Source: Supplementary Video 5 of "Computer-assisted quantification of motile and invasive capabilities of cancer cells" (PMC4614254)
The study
The authors build 2D and 3D assays, with automated imaging and image analysis, to measure how medulloblastoma cells move and spread, and test how growth factors and inhibitors affect this.

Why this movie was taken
It is a live view of the spheroid assay. Human DAOY medulloblastoma cells stably expressing LifeAct-EGFP, which labels F-actin, were grown into a spheroid in a hanging drop and embedded in bovine collagen I. Widefield-type fluorescence microscope, 20x objective, one panel. EGFP fluorescence is shown in inverted greyscale, so dark means more signal. One frame every 30 min for 18 h (37 frames); printed clock in hours:minutes, from 00 to 17:59. Scale bar 100 µm.

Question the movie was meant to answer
What do the cells of a spheroid do over time in a surrounding 3D collagen matrix, and do any leave it, when and in which direction?

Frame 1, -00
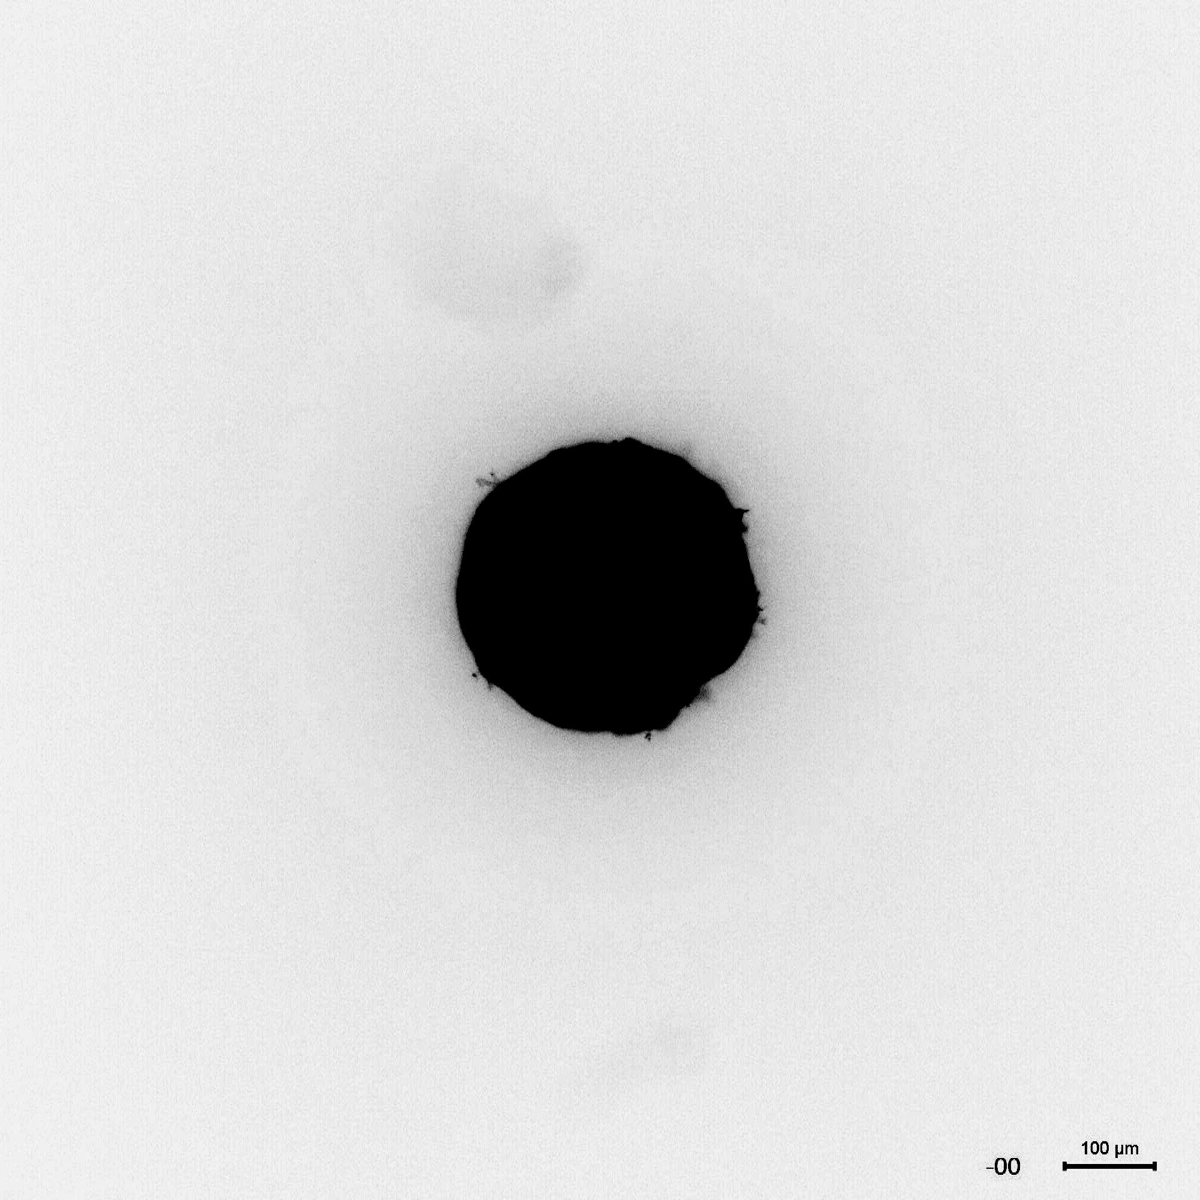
DAOY medulloblastoma cells have been packed into a spheroid about 320 µm across, a stand-in for a small tumour mass, and surrounded by collagen I, a fibrous matrix they can grip. Within such a spheroid, cell-cell adhesion and cortical actomyosin tension hold cells together and round up the aggregate. To leave, a surface cell must polymerise actin into protrusions, attach them to collagen fibres through integrins, pull its body forward by contraction and loosen its hold on neighbours, often also digesting matrix with proteases. LifeAct-EGFP binds F-actin, so it shows the machinery that drives this. The experiment asks whether, when and in which direction cells make that switch, possibly without added growth factor, though the frames cannot confirm the treatment.

At the start the spheroid is still compact and cohesive: its rim is nearly circular and smooth, and no cell bodies lie in focus in the surrounding collagen. A few short, ragged actin-positive tufts project from scattered points on the rim. They may be the first protrusions testing the matrix, but could equally be blebs or fragments of loosely attached cells; only later frames can tell. Signal from the thick spheroid is saturated, so actin organisation inside it cannot be read, and invasion must be judged at the edge.

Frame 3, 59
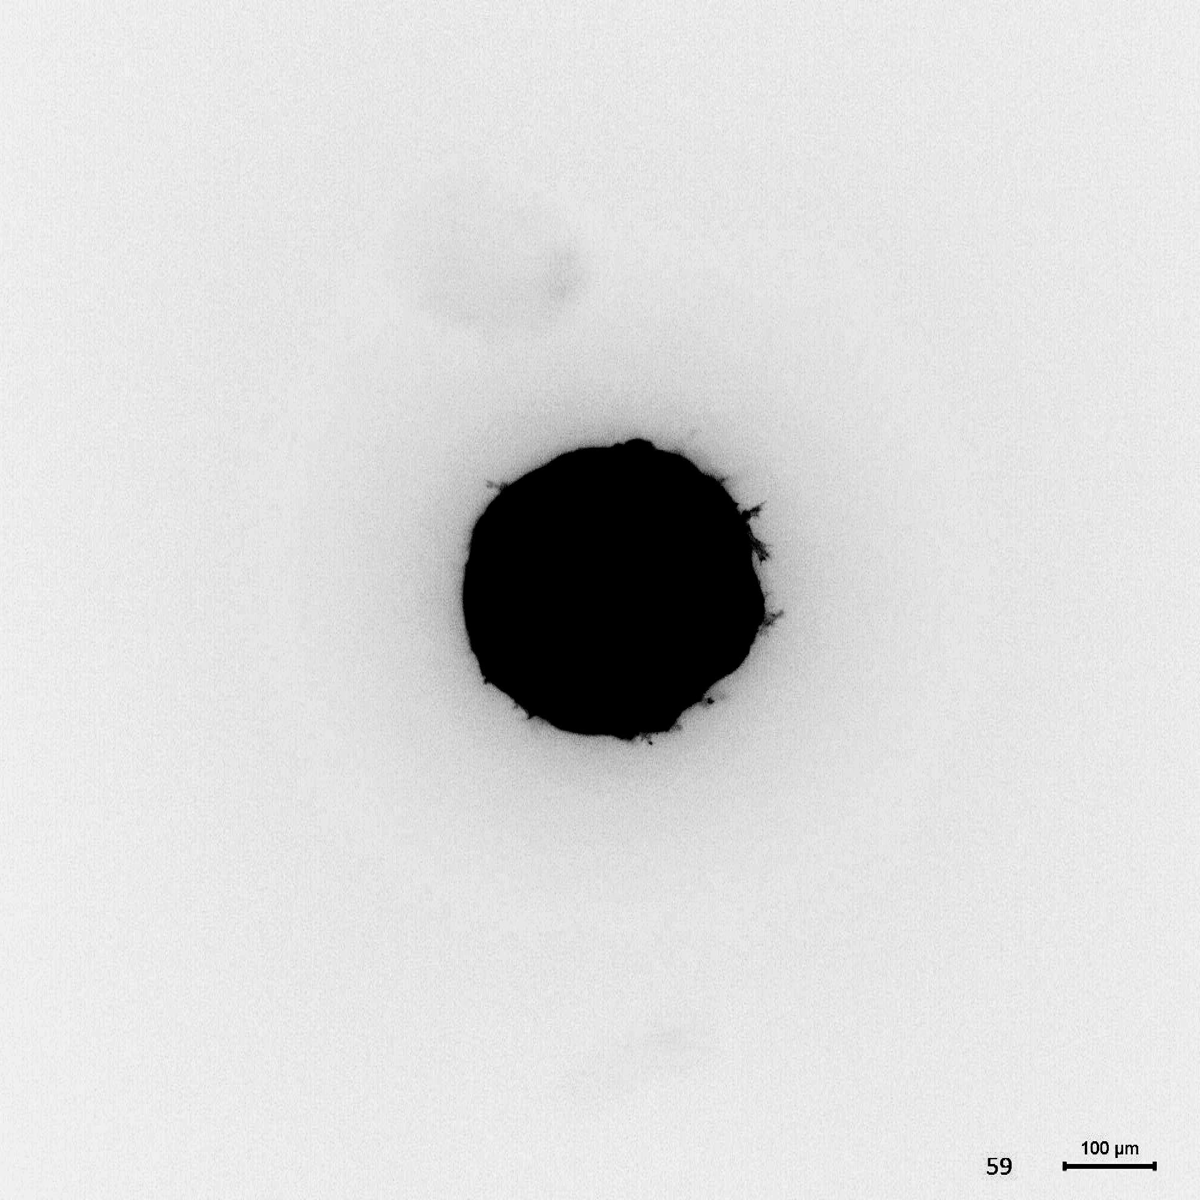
Surface cells are now building actin-rich protrusions into the collagen, while the spheroid itself stays cohesive. On one flank, short stubs have lengthened over the hour into branched, finger-like tufts reaching roughly 15-25 µm from the rim. Others behave differently: a thin spike on the lower rim lengthened by about 30 min and was shorter again by 59 min, and the tuft on the opposite upper flank persists without clear growth.

This supports active protrusion over the fragments or blebs I allowed for earlier, at least on the growing flank: blebs are usually smooth, round and gone within minutes, whereas these branch and grow. Probably Arp2/3- and formin-driven actin assembly pushes the tips along collagen fibres, and those that gain integrin adhesion persist while others retract. No cell body has clearly left, so this is probing rather than invasion. The uneven distribution could reflect local fibres or a few more active cells; it does not yet establish a preferred direction.

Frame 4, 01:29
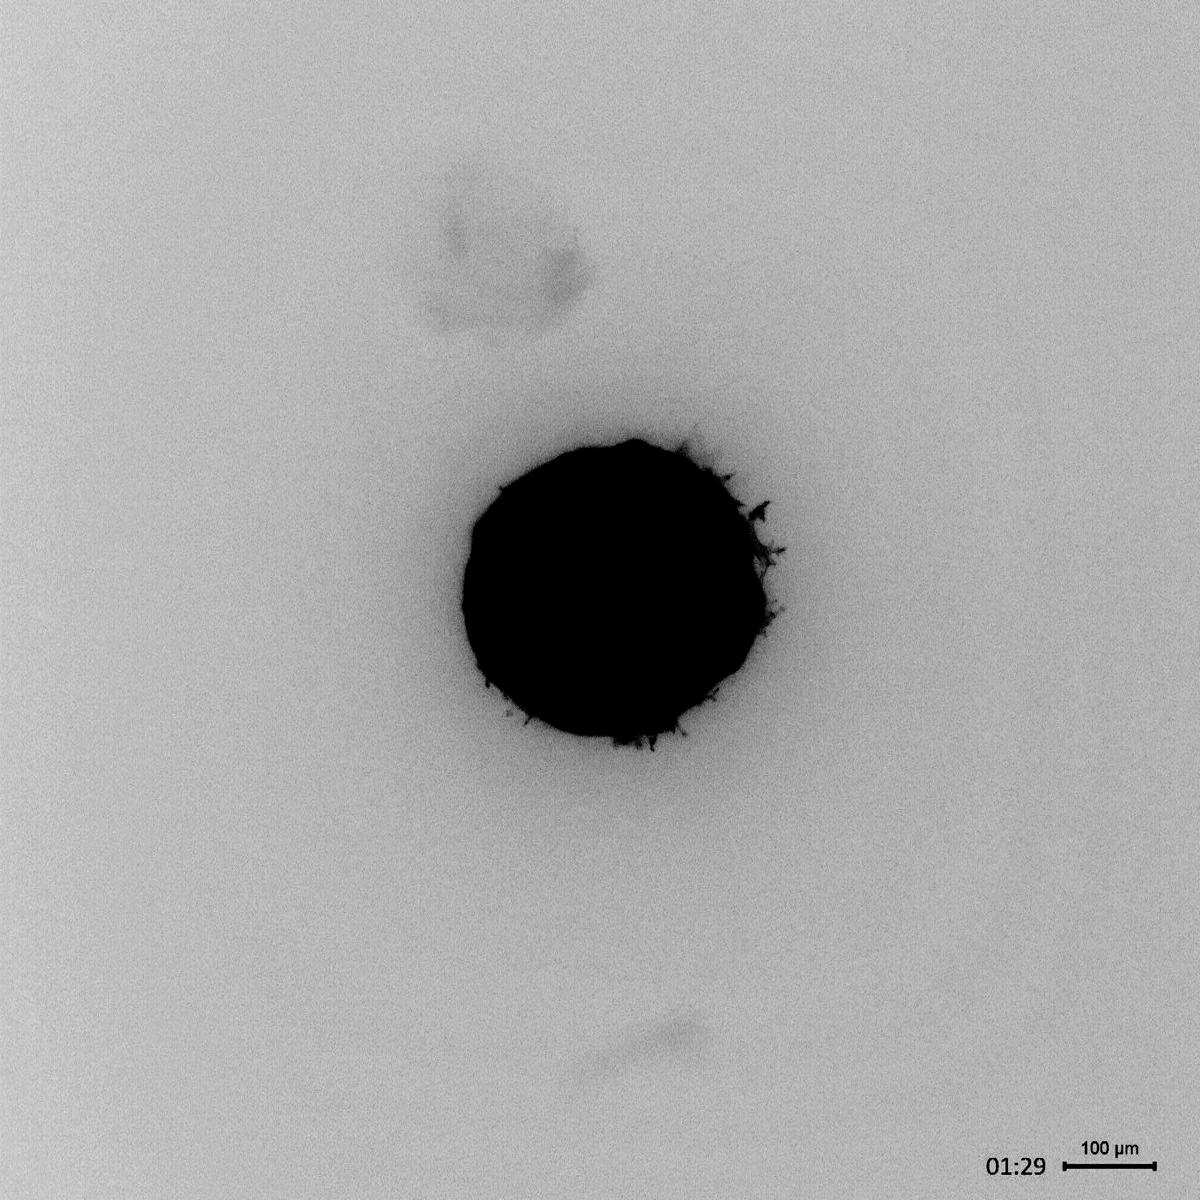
More surface cells are now extending actin into the collagen, and the flank that led earlier is still ahead. There, one branched tuft has condensed into a thick, F-actin-rich wedge that appears joined to the rim by a narrow neck. Its neighbour has pushed a pointed branch further out, to roughly 25-30 µm from the rim. The wedge may be the front of a cell working its way out, with actomyosin pulling on anchored fibres, but no nucleus or cell body can be identified, so I would not call it escape.

Short spikes have also appeared on the adjoining upper rim and multiplied along the lower rim. The whole image is darker, which may exaggerate faint spikes, but not the changes in tuft shape. The opposite upper tuft has shrunk to a stub despite the darker image, suggesting that it retracted, probably for want of firm adhesion, or left focus. The spheroid's size is unchanged, so protrusion still precedes any clear dispersal.

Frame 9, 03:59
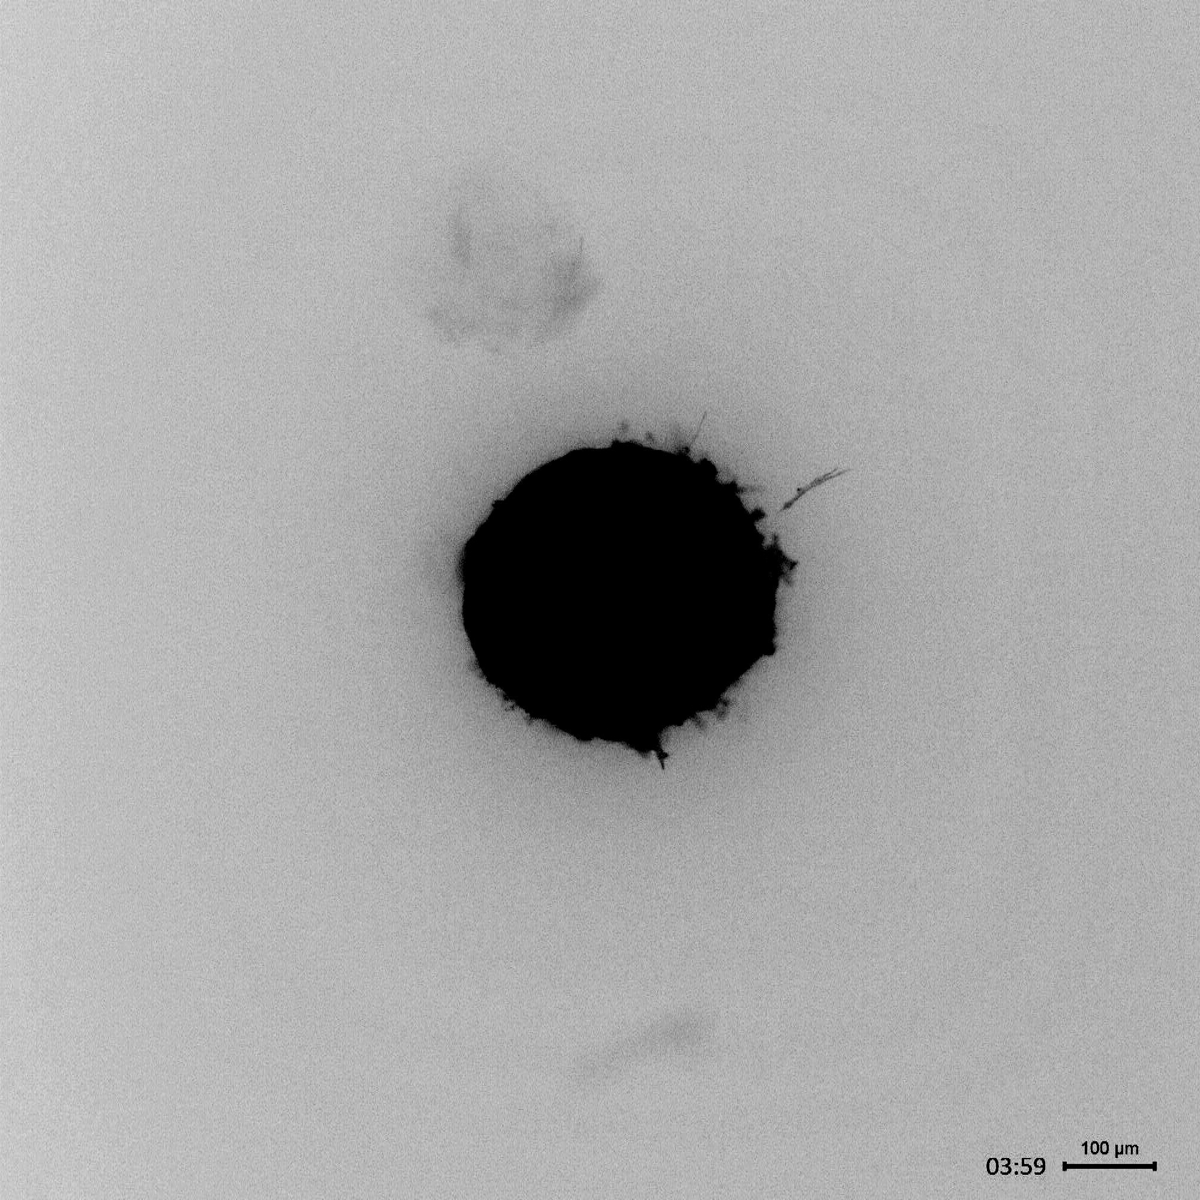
A first cell has apparently left the spheroid, and it came from the leading flank. The F-actin-rich wedge pushed out an arm by 01:59 and had a visible gap behind it by 02:29. It then drew up its rear into a compact body by 02:59, and stretched to about 85 µm by 03:59. Most of that stretch came from its tip, which advanced radially to roughly 110 µm from the rim, while its rear crept only about 10 µm back toward the spheroid. This supports my guess that the wedge was a cell front; a passive fragment would not shorten and then re-extend. A dark knob stayed on the rim at its base, so without a nuclear label a motile piece that broke from its cell body cannot be excluded.

The sequence resembles mesenchymal migration: release and contraction, then actin-driven extension, probably along collagen fibres with the rear still anchored. A thin, out-of-focus tether could persist.

The neighbouring tuft fanned out, then drew into a thicker knob, and the same flank bulged about 10 µm, perhaps as more cells push outward. A fine spike on the upper rim and a pointed projection below persist, so probing is widespread, but escape is so far local.

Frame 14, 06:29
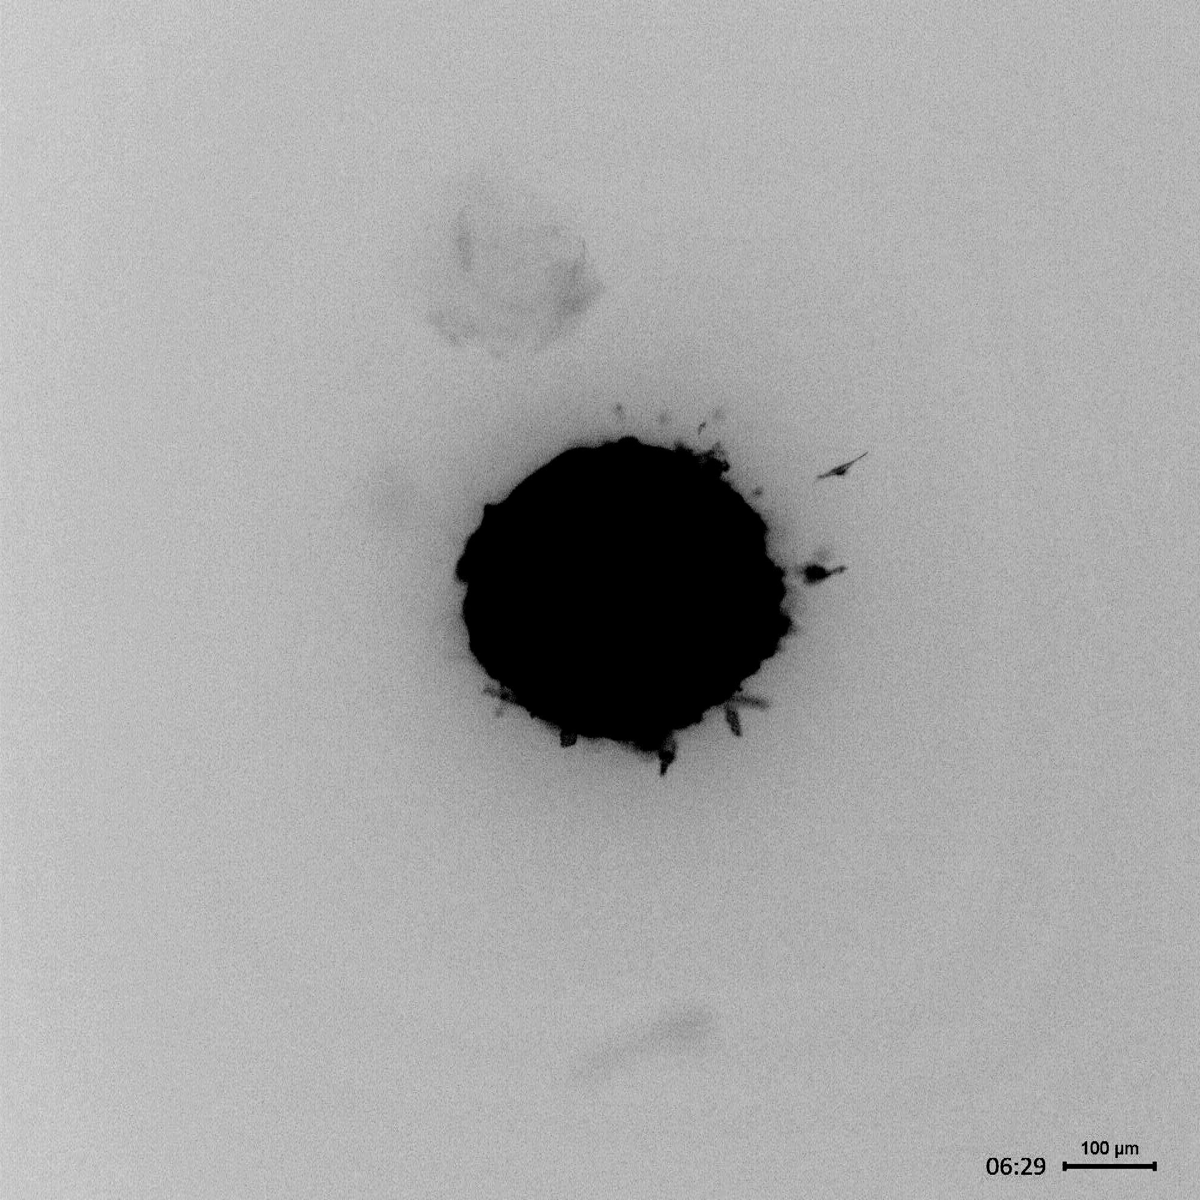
A second cell is now working its way out of the spheroid, again from the leading flank. The neighbouring knob lengthened outward, drew away from the rim by about 05:29, then gathered into a compact body with an F-actin-rich front. A faint strand still bridges the space to the rim, so it has probably not fully let go. So far it is repeating the first cell's extension and contraction, so this flank may offer favourable fibres or more motile cells.

The first cell drew in its rear by 04:29, as expected if actomyosin contraction frees trailing adhesions. Its body advanced about 50 µm outward by 05:29, then slipped back some 20-25 µm as a bipolar spindle. Having processes at both ends probably leaves it pulling both ways, so its travel is not steadily radial.

Invasion is also broadening: paired stout processes about 30 µm long now grow from the lower flank, and other lower protrusions thicken. A blurred body moved off the opposite flank, but out of focus, it cannot be confirmed as an invading cell.

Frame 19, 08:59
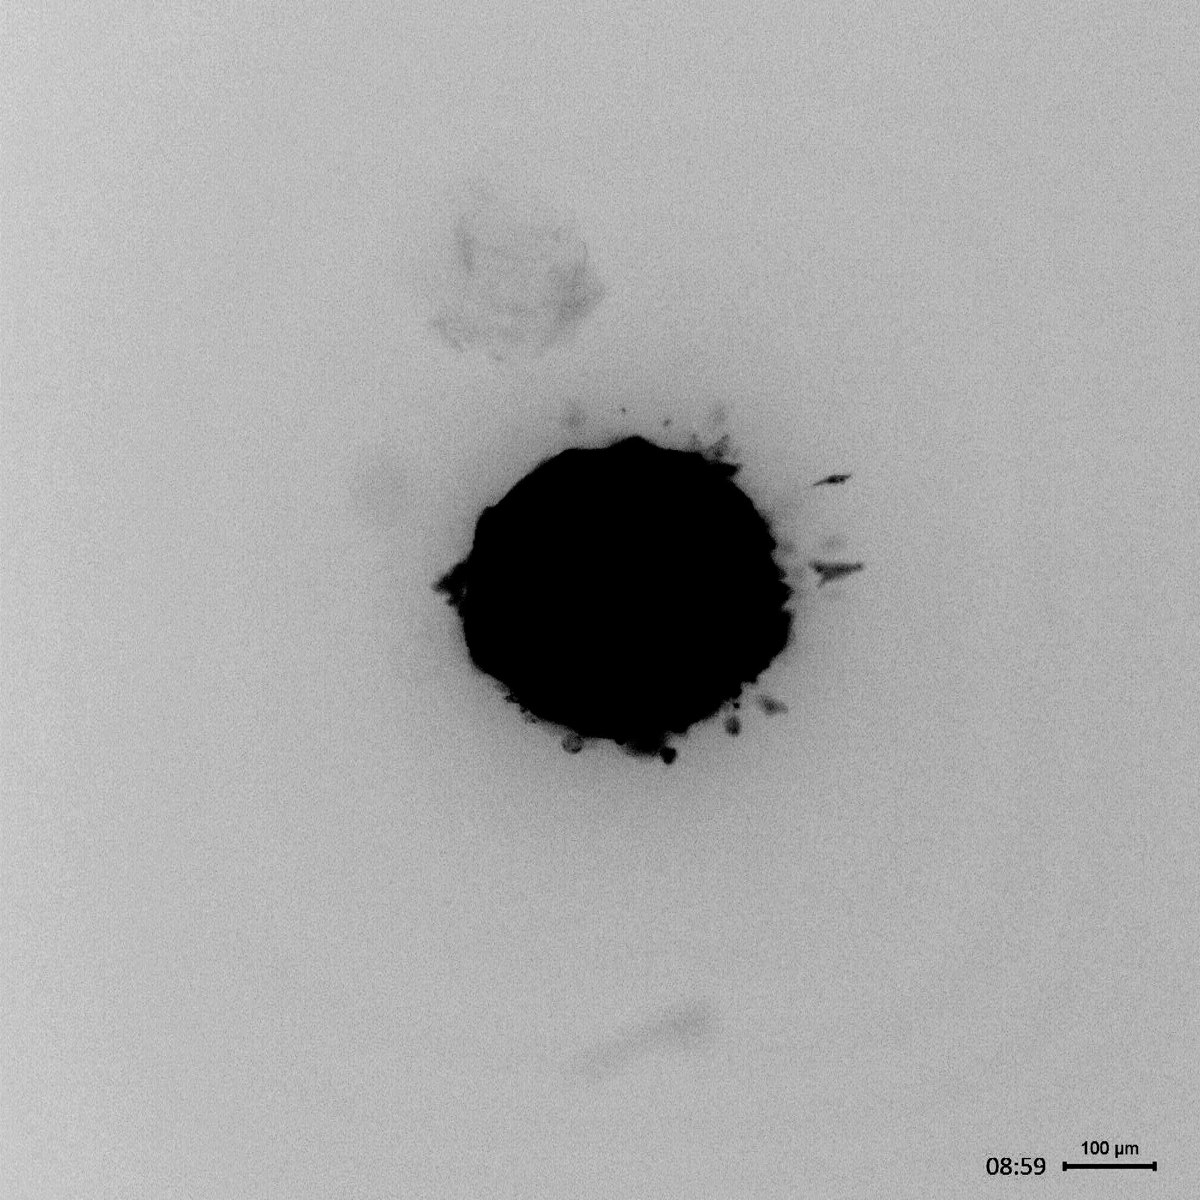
Escape is spreading around the spheroid, but leaving it does not mean steady outward travel. The second cell stretched to about 80 µm by 07:59, its rear again reaching almost to the rim. By 08:59 it had drawn in that rear, leaving a clear gap, and formed a broader wedge, its tip 15-20 µm further out than at 06:29. Front adhesions probably held while actomyosin pulled the rear free. The first cell shortened, re-extended and shortened again with no net outward gain, perhaps because traction at its two ends is balanced.

On the lower flank, the paired processes shortened into small bodies apparently separate from the rim, and a neighbouring knob rounded up just outside it. These are probably detaching cells, though out-of-focus links, failed protrusion or dying cells remain possible. The opposite flank now extends a branched, actin-rich tuft about 25-30 µm, while lower-left spikes retract, so invasive activity is no longer confined to the leading flank.

